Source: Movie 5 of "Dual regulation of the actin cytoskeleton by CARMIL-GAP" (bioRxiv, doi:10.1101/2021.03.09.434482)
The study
CARMIL-GAP is a scaffold protein with a domain that binds actin Capping Protein and a GAP domain for Rac-type GTPases. The authors knock out its gene in Dictyostelium strain AX3, put back normal or mutant versions, and test actin-dependent behaviours such as phagocytosis, motility and the aggregation triggered by starvation.

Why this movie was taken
It is one of a set of "streaming assays" of starved amoebae comparing wild type, knockout line M1, and M1 carrying different GFP-tagged constructs. This one is M1 complemented with GFP-tagged, unmutated CARMIL-GAP. Single greyscale, low-magnification view of a cell population; the imaging mode is not stated, and grey levels should not be read as GFP signal. The printed clock (apparently h:min) runs from 00:00 to 16:56. The caption says one image every 10 min for 17 h, but 350 frames over this clock means about 2.9 min apart. How clock zero relates to the start of starvation is not stated. No scale bar.

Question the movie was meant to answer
How does the arrangement of these starved cells change over about 17 h, if at all, and when?

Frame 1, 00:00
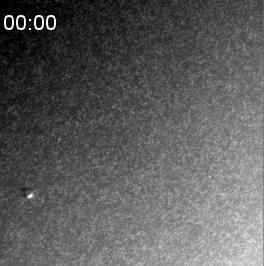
The amoebae begin as a population of separate cells: they form an even, fine-grained lawn with no streams, mounds or cell-free gaps, although single cells are barely resolved at this magnification.

In Dictyostelium generally, starvation switches growing cells to a developmental programme in which they express the cAMP receptor cAR1, adenylyl cyclase and adhesion proteins. Some cells begin to release cAMP in pulses every several minutes. Their neighbours sense it, crawl toward the source and release more, so waves spread through the lawn. Cells then line up head to tail into streams that drain into mounds.

Each step toward cAMP depends on Rac-driven actin assembly at the cell front. CARMIL-GAP can act there twice, by binding Capping Protein, which blocks filament barbed ends, and by promoting GTP hydrolysis on Rac-type GTPases. These M1 cells lack their own gene but carry the intact GFP-tagged protein, so the movie asks whether it supports aggregation and on what schedule; judging rescue needs the wild-type and M1 movies.

The even lawn fits cells that have not yet begun directed collective movement, but a still frame cannot exclude cAMP signalling already under way. The lone bright, shadowed body is probably debris or a clump, not an aggregate.

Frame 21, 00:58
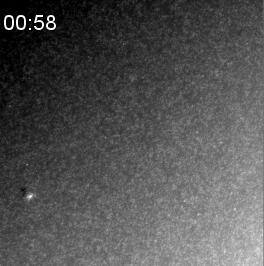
The amoebae remain an unaggregated population through the first hour: the lawn stays evenly fine-grained, with no alignment into streams, no local thickening and no cell-free gaps. Its grain is real cell texture rather than image noise, because it largely persists between neighbouring images, and it rearranges gradually over tens of minutes. That fits cells crawling or changing shape locally in uncoordinated directions, although single paths are not resolved. No bands that would mark cells responding together to a cAMP wave are detectable.

This lag is expected if the cells were starved recently. In wild-type Dictyostelium, several hours usually pass before enough cAR1, adenylyl cyclase and adhesion proteins accumulate for cells to relay cAMP and hold on to one another. These cells are probably still building that machinery, so the quiet hour says nothing yet about how well the restored CARMIL-GAP works. The whole lawn jumps sideways once, between 00:12 and 00:15, while the bright, shadowed body stays put. The body therefore does not travel with the cells and is not an aggregation centre.

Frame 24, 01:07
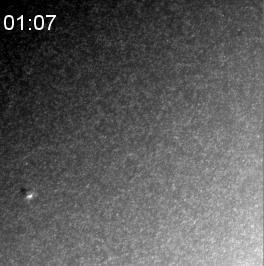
The amoebae did not visibly reorganise over these nine minutes: the lawn is still continuous, with no streams, thickened patches or clearings. Its fine texture drifts only slightly, as expected if cells creep or change shape a little in place. The slightly crisper grain at 01:07 is not enough to indicate that the cells have begun to align.

The interval is still informative, because in wild-type Dictyostelium established cAMP waves recur roughly every six to ten minutes, and the cells elongate and move together as each one passes. About one such cycle would fit here, yet no band of cells responding in step crosses the lawn. The cells are therefore probably still before large-scale relay, although weak or local pulses could go undetected at this magnification and contrast.

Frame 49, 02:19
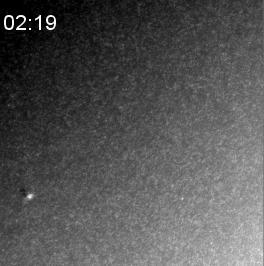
The amoebae remain a dispersed, unaggregated lawn through 02:19: no streams, thickened patches or cleared zones have formed. The fine pattern of the lawn nevertheless turns over substantially across these 72 minutes, far more than between neighbouring images, so the cells are probably rearranging locally while overall density stays even. A tiny bright point, visible in nearly the same place since at least 01:27, gathers no cells around it, so it is more likely a rounded cell or a particle than a young aggregation centre.

This longer quiet stretch strengthens the view that coordinated movement has not begun: no regular brightness waves cross the lawn, and sustained cAMP relay over an hour should start to draw cells into uneven density. In wild-type Dictyostelium, early starvation is spent shutting down growth genes and inducing cAR1 and the relay enzymes, and these cells are probably still in that phase. Two hours without streams is within a normal schedule if starvation began near clock zero, so it shows neither failure nor success of the restored CARMIL-GAP.

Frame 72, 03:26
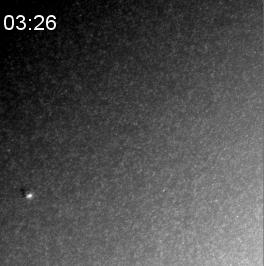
The amoebae still have not begun to aggregate at 03:26: the lawn stays continuous, with no streams, thickened patches or clearings. Its grain keeps turning over slowly at the same pace as before, which suggests local, unpersuaded movement rather than a change in cell behaviour. Any rhythmic brightening is too weak to separate from changes in illumination, so early relay is neither shown nor excluded.

The whole lawn jumps sideways between 02:40 and 02:43, and the tiny bright point moves with it by a similar amount. Its new place is therefore not a crawl: it is a cell or particle resting among the amoebae, and it still gathers no neighbours. The large bright body does not move with the lawn, so it is not one of the cells.

In wild-type Dictyostelium, organised cAMP waves begin around four hours after starvation (PMC10027319), so these cells are probably still building their sensing and relay machinery. If clock zero is close to starvation, the lag does not yet suggest that restored CARMIL-GAP is failing.

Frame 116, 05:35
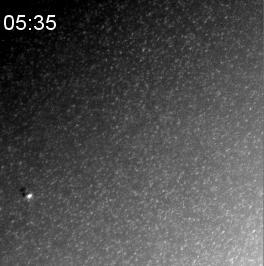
The amoebae are leaving their long quiet phase: from about 04:30 to 04:50 the even lawn gradually becomes coarser, and by 05:35 it is peppered across the field with small bright grains. The change builds over roughly an hour and persists. The lawn pattern also turns over faster than in the first hours, so the cells are probably moving or changing shape more vigorously, not merely coming into sharper focus. The grains are probably cells that have become taller or more compact, or small groups beginning to stick together.

The cells have not yet aggregated: there are still no streams, mounds or large clearings. A faint brightness rhythm of about 6.5 to 7 minutes is at the edge of detection, which would fit cells starting to respond together to cAMP pulses, but it is too weak here to prove it. The grains appear throughout the lawn rather than around a few centres, which suggests a population-wide change in cell state or local contact. In wild-type Dictyostelium, cAMP relay and developmentally induced adhesion appear around this stage, so these cells may be gaining that competence.

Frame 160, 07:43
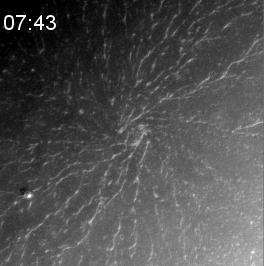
The amoebae have begun aggregating around one main centre in this field, and they now respond in waves. By 05:55 to 06:18 a faint patch of aligned cells appears there, by 06:39 short strands flank it, and by 06:59 the surrounding grains have lengthened along lines pointing toward it. Between 07:22 and 07:43 these pieces join into long, sometimes branching streams, and the lawn between them thins.

The radial order implies a shared directional cue, almost certainly relayed cAMP. In support, faint periodic brightness waves sweep the lawn in this interval, recurring about every 6 to 7 minutes at this sampling, and their fronts appear to curve around the centre from about 06:20. They probably mark cells changing shape as each cAMP pulse passes; images 2.9 minutes apart could disguise a faster rhythm. Adenylyl cyclase sits at the rear of streaming cells (PMC5445419), so strands can recruit and merge.

The centre is still a loose, curved loop, not a compact mound; it could surround a rotating cAMP source, but that is a guess.

M1 cells carrying intact CARMIL-GAP can therefore polarise and stream; whether that is rescue depends on the comparison movies.

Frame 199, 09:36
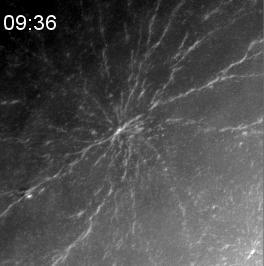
The amoebae are consolidating many thin streams into a few main routes that meet at the first centre, while a second focus starts at the field's corner. The central loop persists to about 08:21, then closes between 08:38 and 08:59 as cells concentrate into a bright, elongated knot on its edge, where the major streams meet. Periodic waves continue, and toward the end of the interval they recur every 7 to 8 minutes at this sampling as rings around the knot. The first centre is therefore probably pacing its territory. The rings show no clear spiral, so a rotating source remains unproven.

By 09:36 two long streams join at the knot from opposite sides, while many finer strands have shortened, broken up or disappeared and the lawn between them is sparser. This fits cells both draining inward and joining neighbouring streams. A thicker stream probably releases more cAMP, and cell-cell adhesion holds its recruits together, so large streams outcompete small ones. Some strands still stop short of the knot, so supply is discontinuous.

The corner spot, visible by 08:12, becomes elongated with short strands beside it by 09:10 to 09:36, so another group of cells is probably starting its own centre. The first knot is not yet a rounded mound.

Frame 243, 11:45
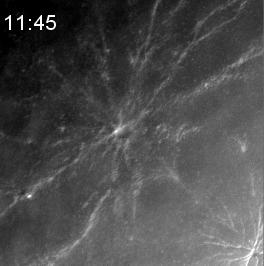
The amoebae now divide between two aggregation centres, and the first loses its rhythm as its streams fray. The corner spot gains short radial streams by about 10:10 and a clear fan by 11:45. This second centre probably relays its own cAMP and captures cells nearby, while the lawn between the territories thins.

Until about 10:40 strong brightness waves, 7 to 8 minutes apart at this sampling, still ring the first knot. They then fall below detection. The knot stays put and gains a shadowed flank from about 11:01, suggesting that cells are piling up into an early mound, but over the same period many of its streams widen, fray or break. Focus drift alone is unlikely, because the second centre's streams stay crisp. The cue that kept these cells aligned has probably weakened or become conflicting.

On the side nearer the second centre, one stream is reduced to a feathery, cross-striped patch. The patch stays in place from about 11:18 to 11:45, so the stripes are more likely cells lying side by side across the old stream than travelling wave bands. Below the knot, cells meanwhile line up into a new arc by about 11:18, and a faint strand leads from it toward the second centre by 11:45. Aggregation is continuing, but its direction is changing.

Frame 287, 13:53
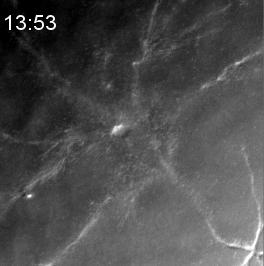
The amoebae are being redistributed between the two centres: the second now appears to be capturing streams that once fed the first. The arc and feathery patches between them join by about 11:56 into a strand reaching toward the second centre. The strand fades from about 12:14 to 12:31, then re-forms, and by 13:33 it is a forked trunk, with one arm meeting a stream that used to run to the original knot. By 13:53 the fork has loosened again, but the trunk still reaches the second centre, whose many fine streams have merged into a few thick ones. A clump left at the outer end of another stream that once pointed to the knot is also drawn out, between about 12:22 and 12:50, into a long strand running to the second centre.

The original knot becomes a compact, shadowed mound, drawing in its tail as its streams fray and stop short of it. No regular brightness waves ring it any longer, which supports a signal that has weakened or been outcompeted, so cells probably reorient toward the stronger source, although individual paths are not resolved. Because frayed cells realign elsewhere, conflicting guidance explains the fraying better than a general loss of adhesion, and these cells can evidently still polarise and stream.

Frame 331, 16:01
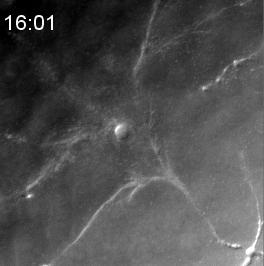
The amoebae at the first centre are rounding up into a smooth mound while the second centre takes over cells around it. The irregular knot becomes a domed, shadowed body by about 14:57 and is nearly circular by 16:01, probably as adhesion and cortical tension minimise its surface. No tip is visible. Nearby streams still fray short of it, so it may be growing little.

Cells in the trunk toward the second centre scatter again around 14:37 to 14:57, then realign by 15:17 into fine converging strands that consolidate into a crisp arc and fork by 16:01. This second recovery again favours shifting guidance over lost adhesion or motility; the two cAMP sources may dominate alternately, but that is a guess. A faint strand now extends from the fork past the mound toward the stream on its far side, and the second centre condenses into a bright, compact body. Another stream, cut off from the mound, breaks into beads, perhaps small secondary aggregates.

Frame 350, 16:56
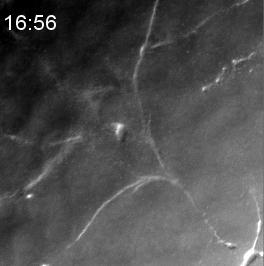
The far-side stream is now rerouted past the first mound. The faint strand of 16:01 strengthens from about 16:30 into a nearly continuous path to the fork by 16:56. The arc's outer tail retreats toward the fork, as if its cells are draining inward, but the path beyond it stays thin and beaded and stops short of the second centre, so delivery there looks patchy. Another isolated stream breaks further into beads.

The first mound does not keep its rounded shape, so the rounding I described was transient. It narrows steadily to a small wedge with a side projection and a longer shadow. It may be rising into a tip, or losing cells to the stronger signal; this view cannot separate them.

Over 17 h these M1 cells with restored CARMIL-GAP coarsen near 4.5–5.5 h, stream by about 7 h and build mounds, but aggregation remains incomplete with no recognisable fruiting bodies. In the study's own M1 movie no streams form by the same clock time, only small clumps, so the restored protein brings back streaming. The wild-type movie streams about an hour earlier and clears its lawn more fully, so recovery looks substantial rather than exact.

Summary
Starved Dictyostelium cells typically gather by relaying cAMP pulses: each cell senses cAMP, builds Rac-driven actin at its front, crawls toward the source, releases more cAMP and adheres to neighbours. Here M1 cells carrying intact CARMIL-GAP stayed a dispersed, slowly rearranging lawn until about 04:30, probably while acquiring relay and adhesion machinery. The lawn coarsened and rearranged faster by 05:35. Periodic brightness waves, probably cells responding to cAMP pulses, became clear between about 05:10 and 06:20. Cells aligned around one centre from about 05:55 and formed long, branching streams between 06:59 and 07:43. The central loop closed into a knot by 08:59 and rings of waves surrounded it while streams merged and the lawn thinned.

A second centre, a bright spot by 08:12, had streams by about 10:10 and a clear fan by 11:45. The first centre's waves faded after about 10:40, its streams frayed, and some realigned toward the second. The first centre formed a compact mound by 13:53, rounded by 16:01 and narrowed to a wedge by 16:56, when a far-side stream ran past it. cAMP was not imaged, so competition between the centres is inferred.

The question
The movie clearly shows that the cells rearrange and when: a uniform lawn (00:00, 02:19), coarsening from about 04:30 (05:35), radial streams by about 07:00 (07:43), two centres (09:36–11:45), then a few thick streams and compact aggregates with cells still streaming (16:56). No recognisable fruiting body forms.

The study's other movies put this in context. Wild type orders radially by about 06:00, M1 forms no streams by 16:56, the GAP-mutant construct forms none, and the Capping-Protein-binding mutant streams only at about 12:30–14:30. Intact CARMIL-GAP therefore restores streaming about an hour later than wild type, and the mutants suggest that the GAP activity matters most. Clock zero relative to starvation is unknown, the caption's interval conflicts with the clock, and one movie per line cannot give the size of the effect.

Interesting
1. Streams switch centres as the first centre's rhythm fades. Ring waves are strong to about 10:40, undetectable soon after, and streams fray from about 11:00 and realign toward the second centre (11:18–15:17); one bypasses the first mound by 16:56. The first centre's signal may have weakened. The rerouting and the timing are clear; the cause is moderately likely. Test: image a cAMP reporter with sparsely labelled cells, at intervals short enough to time each wave, and compare wild type.

2. M1 cells appear to relay without streaming. In the M1 movie broad brightness waves cross the lawn from about 07:00 to 12:00, yet only clumps follow. CARMIL-GAP may be needed to turn the pulses into persistent, head-to-tail movement rather than to make them. I am moderately confident in the waves, less so in their meaning. Test: measure cAMP waves and cell paths together in M1 and rescued cells.

3. Isolated streams bead, and the first mound narrows (16:01–16:56). Wild-type streams in the companion movie also break into short pieces, and stream breaking is normal in wild-type cells (PMC6592521), so beading need not be a defect. Narrowing could mean a rising tip or cell loss. Test: follow beads beyond 17 h, image the mound from the side, count its cells, and vary adhesion or the group-size factor countin.

